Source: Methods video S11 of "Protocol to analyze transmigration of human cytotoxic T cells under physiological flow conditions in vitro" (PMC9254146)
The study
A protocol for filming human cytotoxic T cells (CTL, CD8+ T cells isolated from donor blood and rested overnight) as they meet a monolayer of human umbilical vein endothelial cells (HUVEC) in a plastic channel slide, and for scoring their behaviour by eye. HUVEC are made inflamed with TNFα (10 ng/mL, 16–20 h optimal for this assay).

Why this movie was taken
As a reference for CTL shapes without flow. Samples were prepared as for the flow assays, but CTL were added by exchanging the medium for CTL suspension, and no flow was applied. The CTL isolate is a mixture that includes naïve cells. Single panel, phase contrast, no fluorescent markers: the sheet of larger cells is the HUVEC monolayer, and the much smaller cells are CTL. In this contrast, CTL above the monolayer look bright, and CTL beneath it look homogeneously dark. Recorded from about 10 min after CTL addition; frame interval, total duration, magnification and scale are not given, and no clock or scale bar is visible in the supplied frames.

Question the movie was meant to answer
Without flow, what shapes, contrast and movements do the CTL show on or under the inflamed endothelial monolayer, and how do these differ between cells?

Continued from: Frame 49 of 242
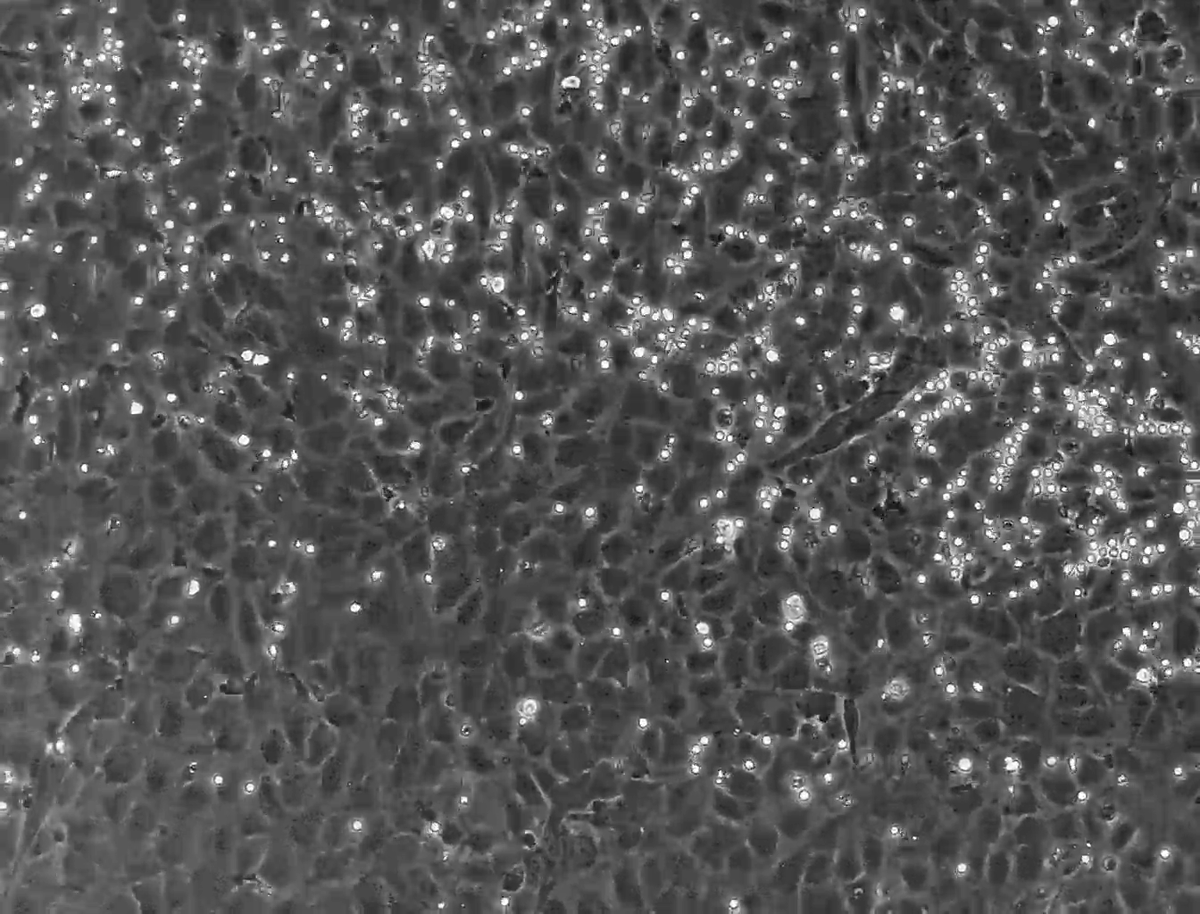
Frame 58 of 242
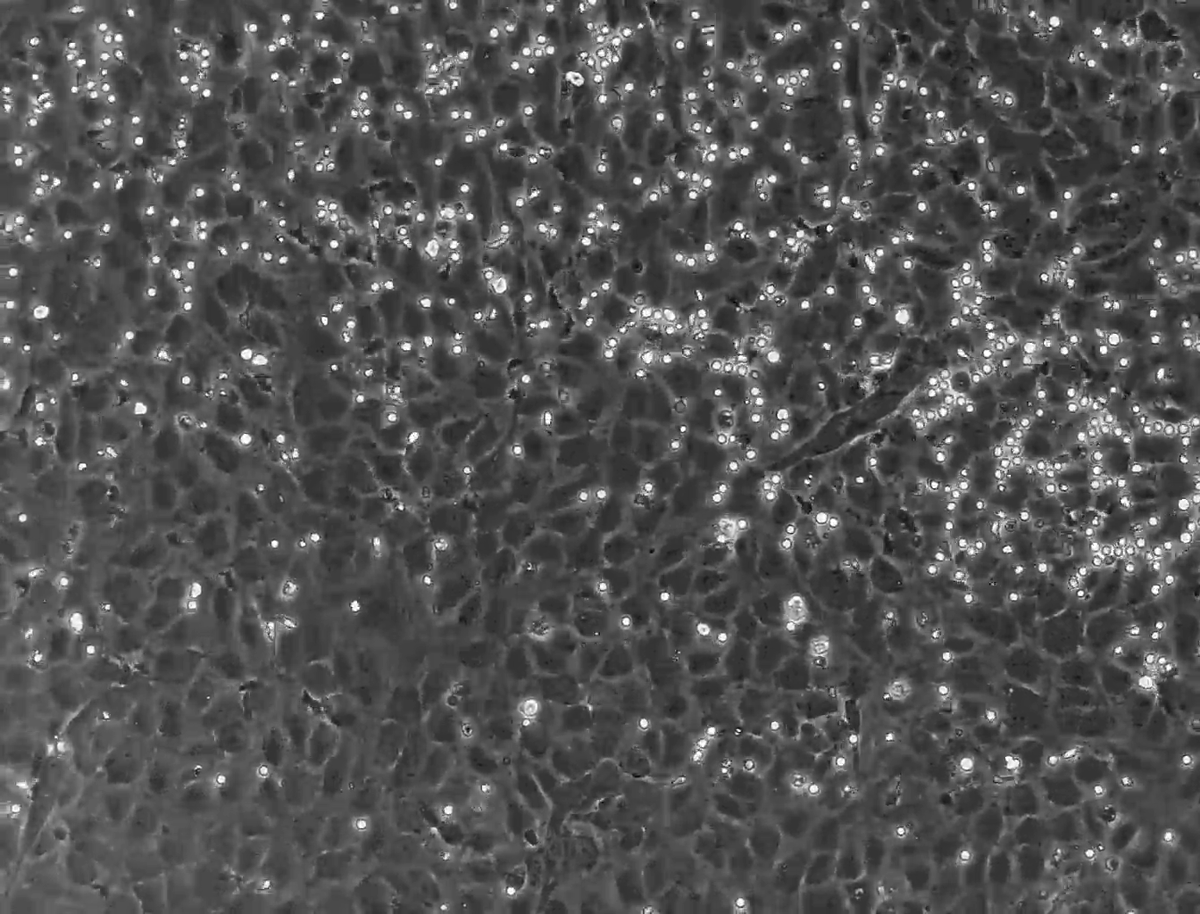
One dark CTL can be followed crawling along an endothelial border, with good evidence that it lies beneath the cells above it. Having left the lobed group near the dense patch, it moves back toward the large spindle cell, passes the position of a round bright CTL between about frames 49 and 53, and emerges on the other side as a dark body against the spindle cell's lower flank by frame 54. The bright cell hardly moves, so the two are probably at different heights. The journey covers about three to four CTL diameters and follows the HUVEC edge, as expected of actin-driven crawling in a confined space.

The cells left behind spread into irregular dark pieces that stay nearby, so local probing and longer crawling coexist. A branched dark profile also becomes clear among bright CTL above the spindle cell, but the image is sharpening too, so this one need not be new.

Above the sheet, the hazy part of the dense patch resolves into separate round CTL, supporting many individual, little-spread cells. Cobblestone borders and the large spindle cell persist; the thinner spindle cell is less distinct, so its outline cannot be confirmed.

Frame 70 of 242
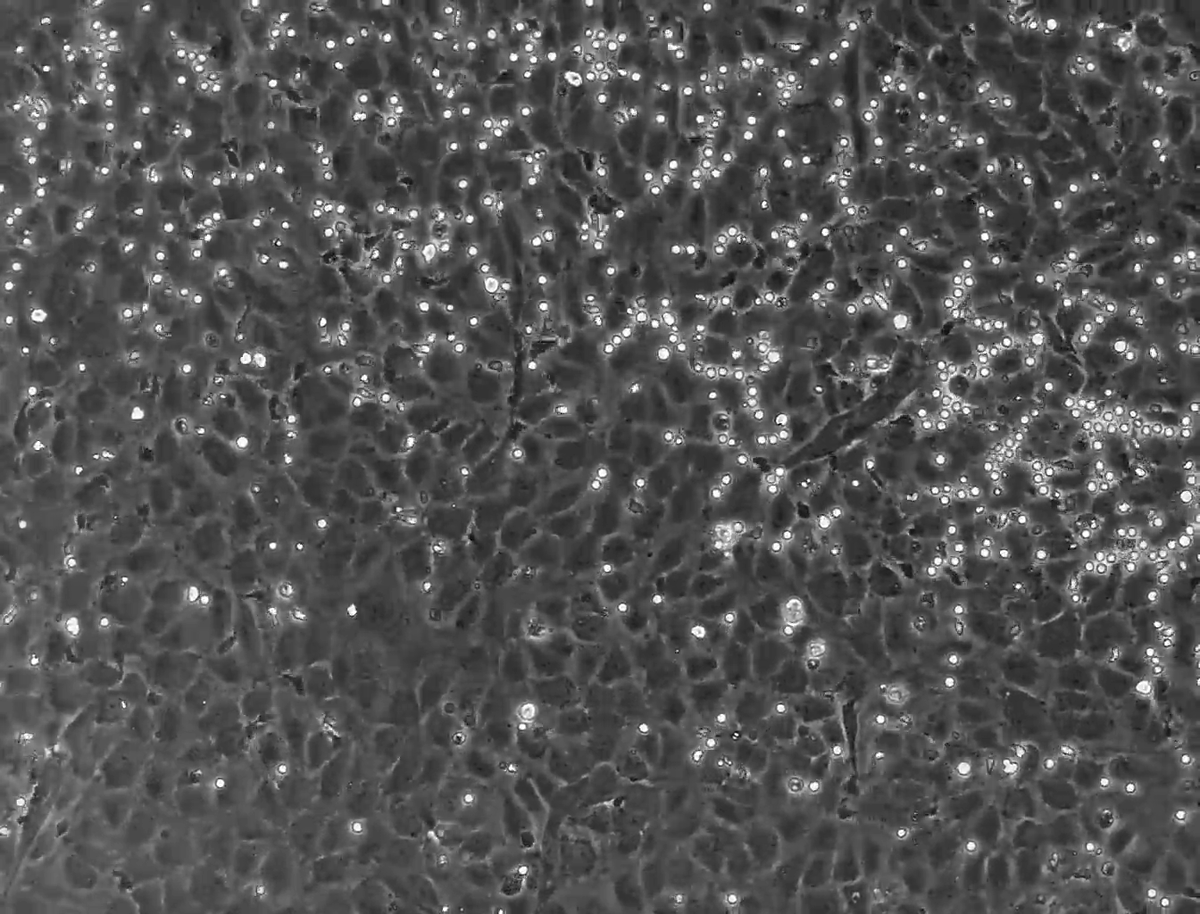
A bright CTL turns dark at an endothelial border, the expected look of a T cell crossing. Just off the lower flank of the large spindle cell, a small textured CTL crawls up to a HUVEC edge, holds there with a compact bright core at frames 64 to 65, loses it at frame 66, and from frame 67 is a dark elongated body that stays on the border. The change takes about two frames. A cell flattening above the sheet could look similar, but it remains dark to the end of the interval.

Other dark CTL, probably already beneath the HUVEC, thread along borders as narrow, deforming bodies. Beyond the upper end of the spindle cell, a short dark profile lengthens into a thin, bent streak, although two cells end to end or an endothelial process would look similar. The lobed CTL below the spindle cell stays close, so much activity is local probing.

Round bright CTL also rearrange: the central group loosens into a more open chain without the cells elongating, so weakly attached cells drifting explains this at least as well as crawling.

The thinner spindle cell is distinct again early on, so its fading at frame 58 was probably an image fault. The monolayer shows no broad opening.

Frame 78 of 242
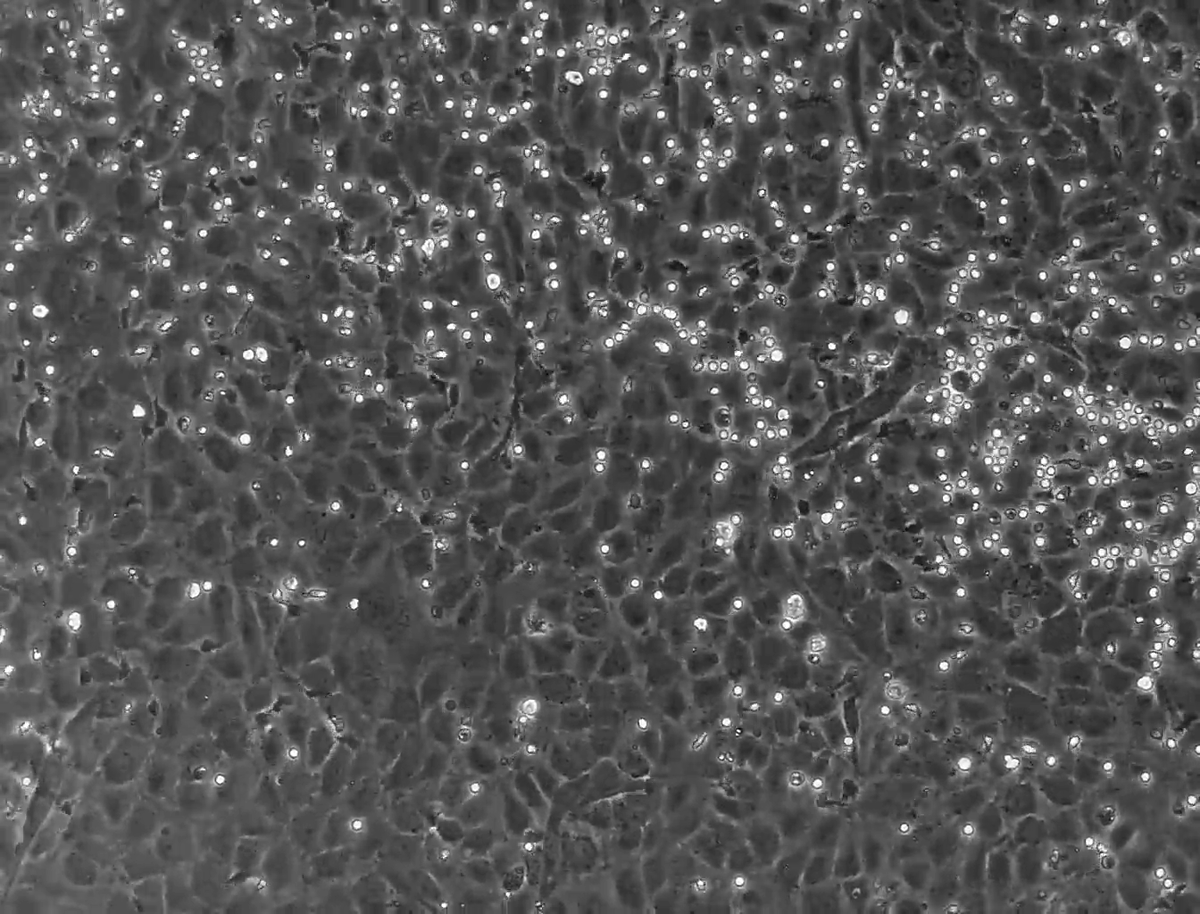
Dark CTL, probably beneath the HUVEC, show a spread-and-disperse phase. Above the large spindle cell, a loose group of lobed bodies shifts and reshapes for most of the interval, then thins into smaller, separated pieces. Individual cells extending arms and moving apart along borders would explain this, though a fading body could also be flattening or decoding poorly. The compact dark CTL below the spindle cell stays put, so motility differs between neighbours.

Two CTL come close to a change of state. Above the spindle cell, a bright CTL rounds up at a border around frames 73 to 75 and a dark streak lies there from frame 77; but a pale profile slides away at the same moment, so it may simply have left. Far beyond the spindle cell's upper end, an elongated CTL loses its bright core only in the last frame.

Near the dense patch's upper edge, a dark streak becomes Y-shaped and then a long, thin line; a probing CTL fits, but a moving HUVEC margin would look similar. Among round bright CTL, a loose diagonal band in the dense patch gathers into a compact rosette. The cells stay round, so drift into low ground or mutual contact is as plausible as crawling. The sheet shows no broad opening.

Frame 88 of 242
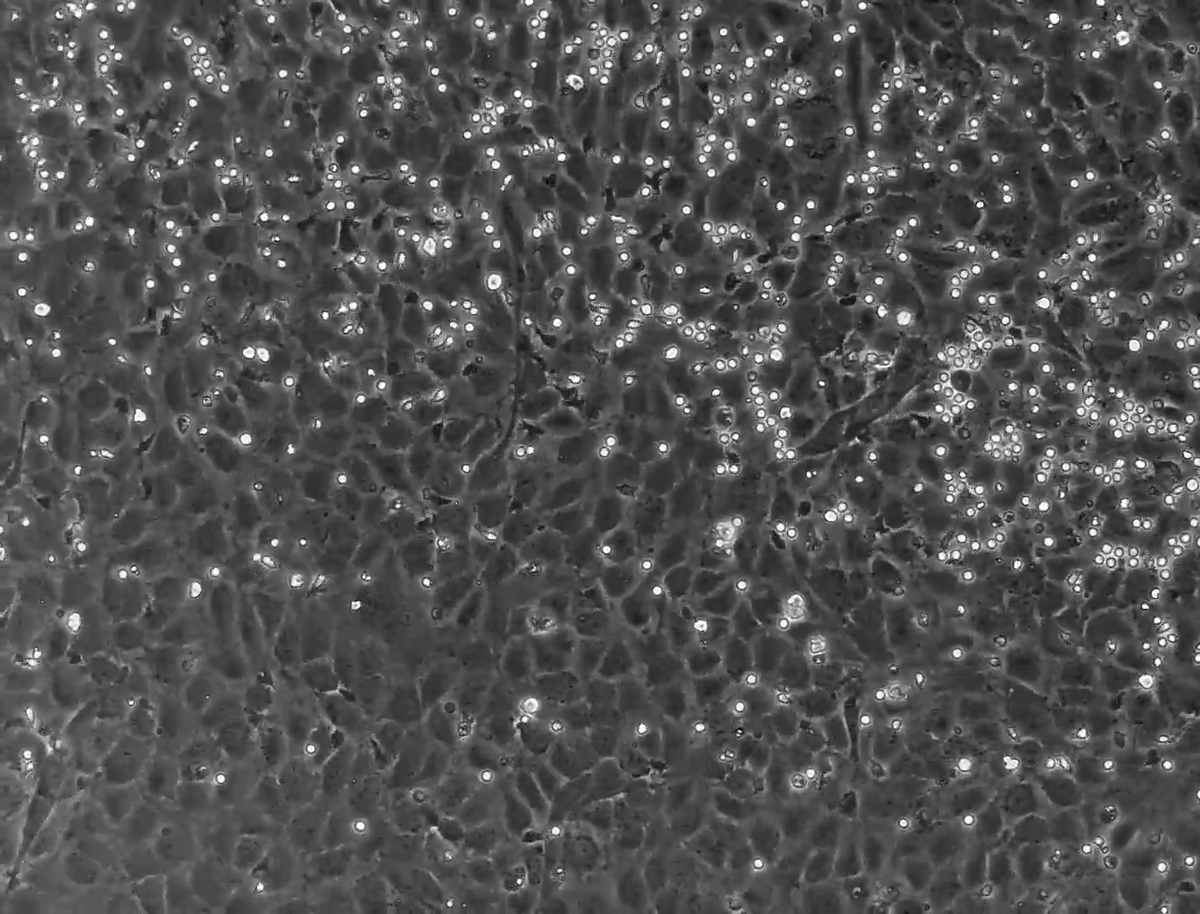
CTL far beyond the large spindle cell's upper end are turning from bright to dark. An elongated CTL that has just lost its bright core is homogeneously dark by frame 79 and stays dark at the same border, becoming angular. A neighbour rounds up brightly at frames 84 to 85, shrinks at frame 86, and is a dark body from frame 87. Both fit crossing, but the second place was dark before the bright bead appeared there, so that cell may have been partly through and come back up before going under. Dark contrast alone therefore does not prove a finished crossing.

Many round CTL are instead carried over the endothelium. Throughout the field, many shift by a good part of a cell diameter or more, mostly in one direction, without elongating, while the larger bright cells stay put. Slight medium movement probably nudges weakly held cells. In the dense patch, the rosette persists and the neighbouring band draws in, so contact or low ground may hold cells that drift together.

Dark CTL left of the dense patch change outline beside the same borders, as in local probing. The thin line I tentatively called a CTL at frame 78 persists as a tapered body several CTL diameters long, so an endothelial cell or margin is likelier. The monolayer shows no broad opening.

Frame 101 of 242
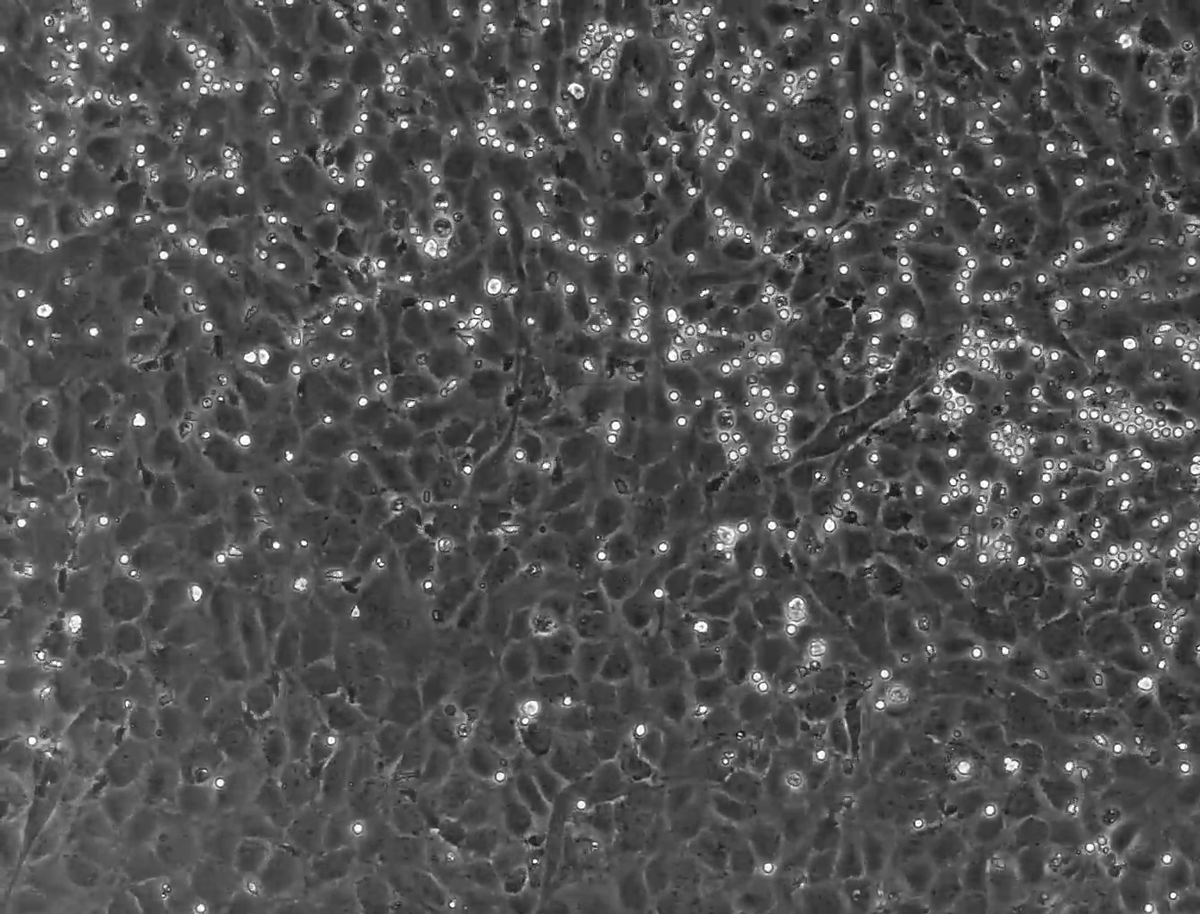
A crossing-like sequence plays out near the far upper edge of the monolayer. A round CTL, bright at frame 88, keeps only a bright bead beside a dark body at frame 89. It is dark from frame 90, then extends into a long dark streak along the border by frames 94 to 97. A body passing through the endothelium bit by bit and then crawling in a narrow space would look like this, and the later streak argues against a passing dimming above the sheet.

Round CTL differ in how firmly they stay put. In the sparse region below the dense patch, many keep moving in a common direction by a cell diameter or more without elongating, whereas a few equally round ones hardly move. Carried cells are probably weakly attached; those that stay could be integrin-bound or caught in a dip, so roundness alone does not mean weak adhesion. In the dense patch, a short row lengthens into a chain along an endothelial border, while the rosette and neighbouring band persist.

Beside the large spindle cell, a group of angular bright CTL gradually thins, and dark bodies just above it become lobed and branched. Crossing could link these changes, but dispersal and local probing also fit. No obvious opening appears in the sheet.

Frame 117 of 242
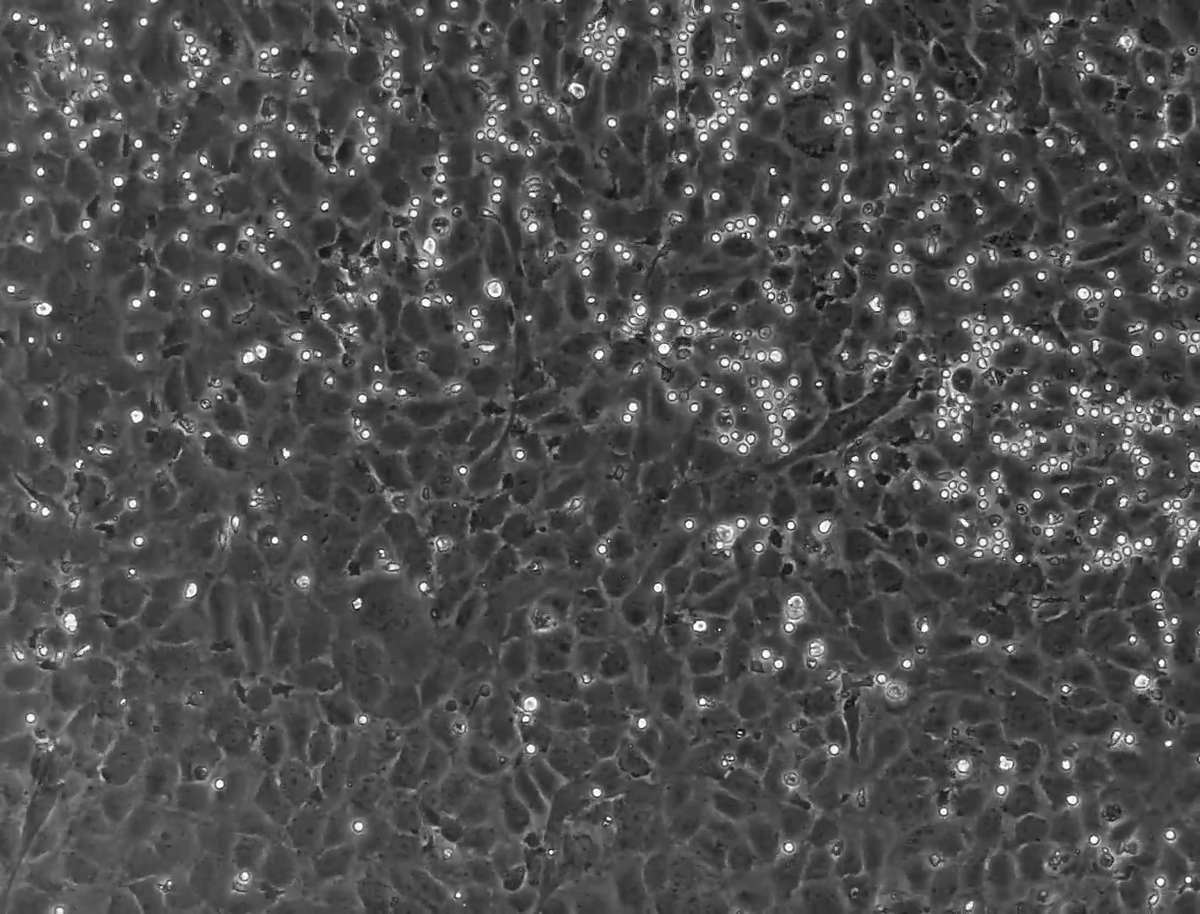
Contacts among round CTL above the endothelium are proving reversible. In the dense patch, the rosette that had persisted loosens early in the interval and spreads into a scattered group and short rows. Meanwhile, the chain above the large spindle cell shortens and gathers into a compact clump. Because the cells stay round and many still shift in a shared direction, drift over low and high ground probably explains this better than active crawling or strong CTL-CTL adhesion.

A polarized bright CTL behaves quite differently. Far above the dense patch, it crawls several cell diameters until about frame 109, dims at frame 110, and from frame 111 a dark streak lies in its place and lengthens. This is a probable crossing, though the dark form is faint.

Dark CTL, probably beneath the HUVEC, are more conspicuous above the spindle cell, where the lobed group shifts and becomes a column of irregular bodies along endothelial borders. Small dark bodies also become clearer along the spindle cell's lower flank and persist while changing shape. The tapered body I reassigned to endothelium at frame 88 becomes shorter and less distinct, perhaps a retracting cell margin. The surrounding sheet shows no broad opening.

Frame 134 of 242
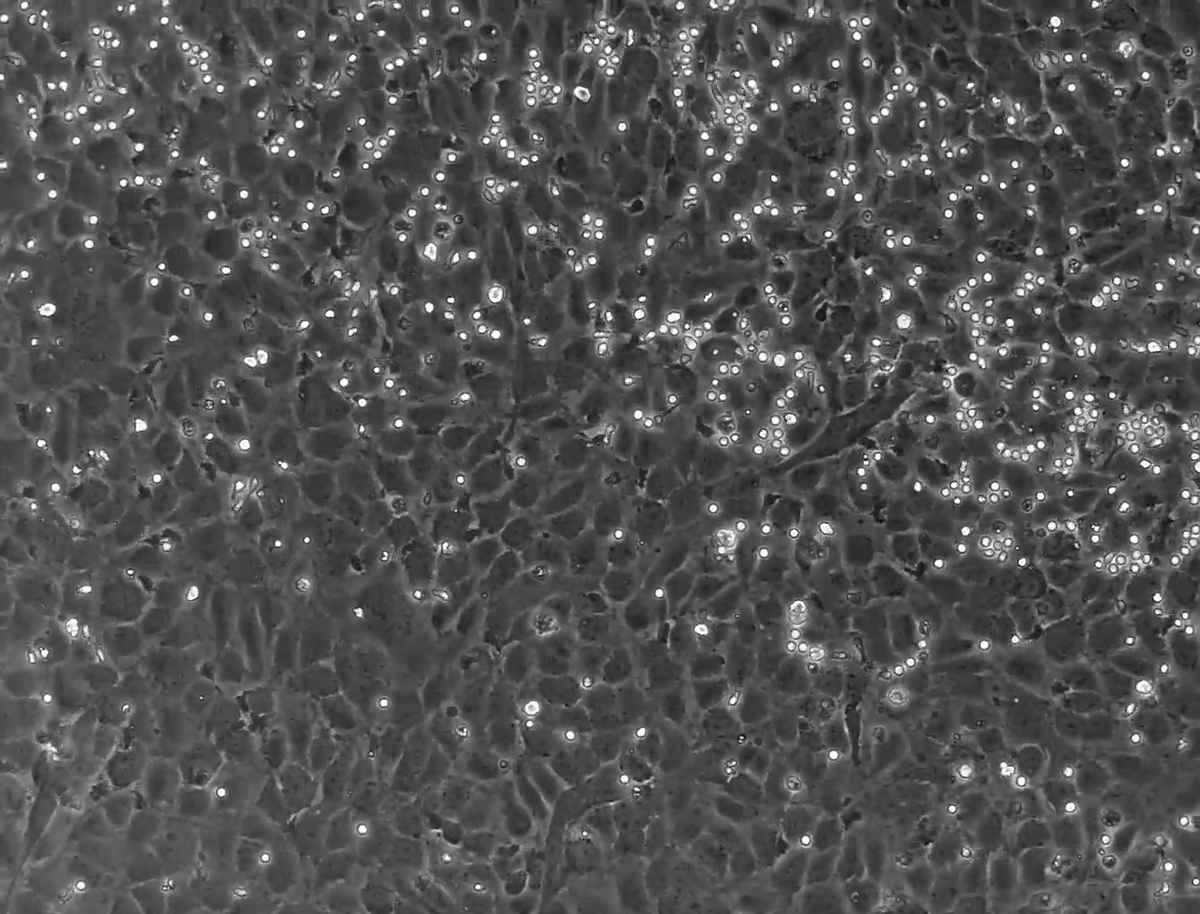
The interval contains the clearest crossing so far. Beyond the upper end of the thin spindle cell, a polarized CTL crawls over the endothelium with a changing, textured outline, then draws into a small, intensely bright body at frames 124 to 125. At frame 126 only a bright speck remains in a dark disc; by frame 127 the disc has spread, and it then narrows and moves off along the edge of one HUVEC. Crawling, shrinkage of the bright part, dark spreading and border-guided movement are the order expected when a T cell pushes through and continues beneath (PMC5810271 describes the same steps in another culture). Whether it went between cells or through one cannot be seen.

Round CTL are still sorted by the surface. In the dense patch, a loose horizontal band condenses into a tight rosette, while the clump above the large spindle cell opens into a chain. In the sparse region, round cells line up in an arc along one HUVEC's edge. Drift into low ground, perhaps stabilized by weak adhesion, explains this best.

Other dark CTL above the spindle cell reshape locally, and those along its lower flank become fewer. Near the tapered body's tip, a thin dark streak lengthens along a border; a CTL or a HUVEC margin would fit. The sheet shows no broad opening.

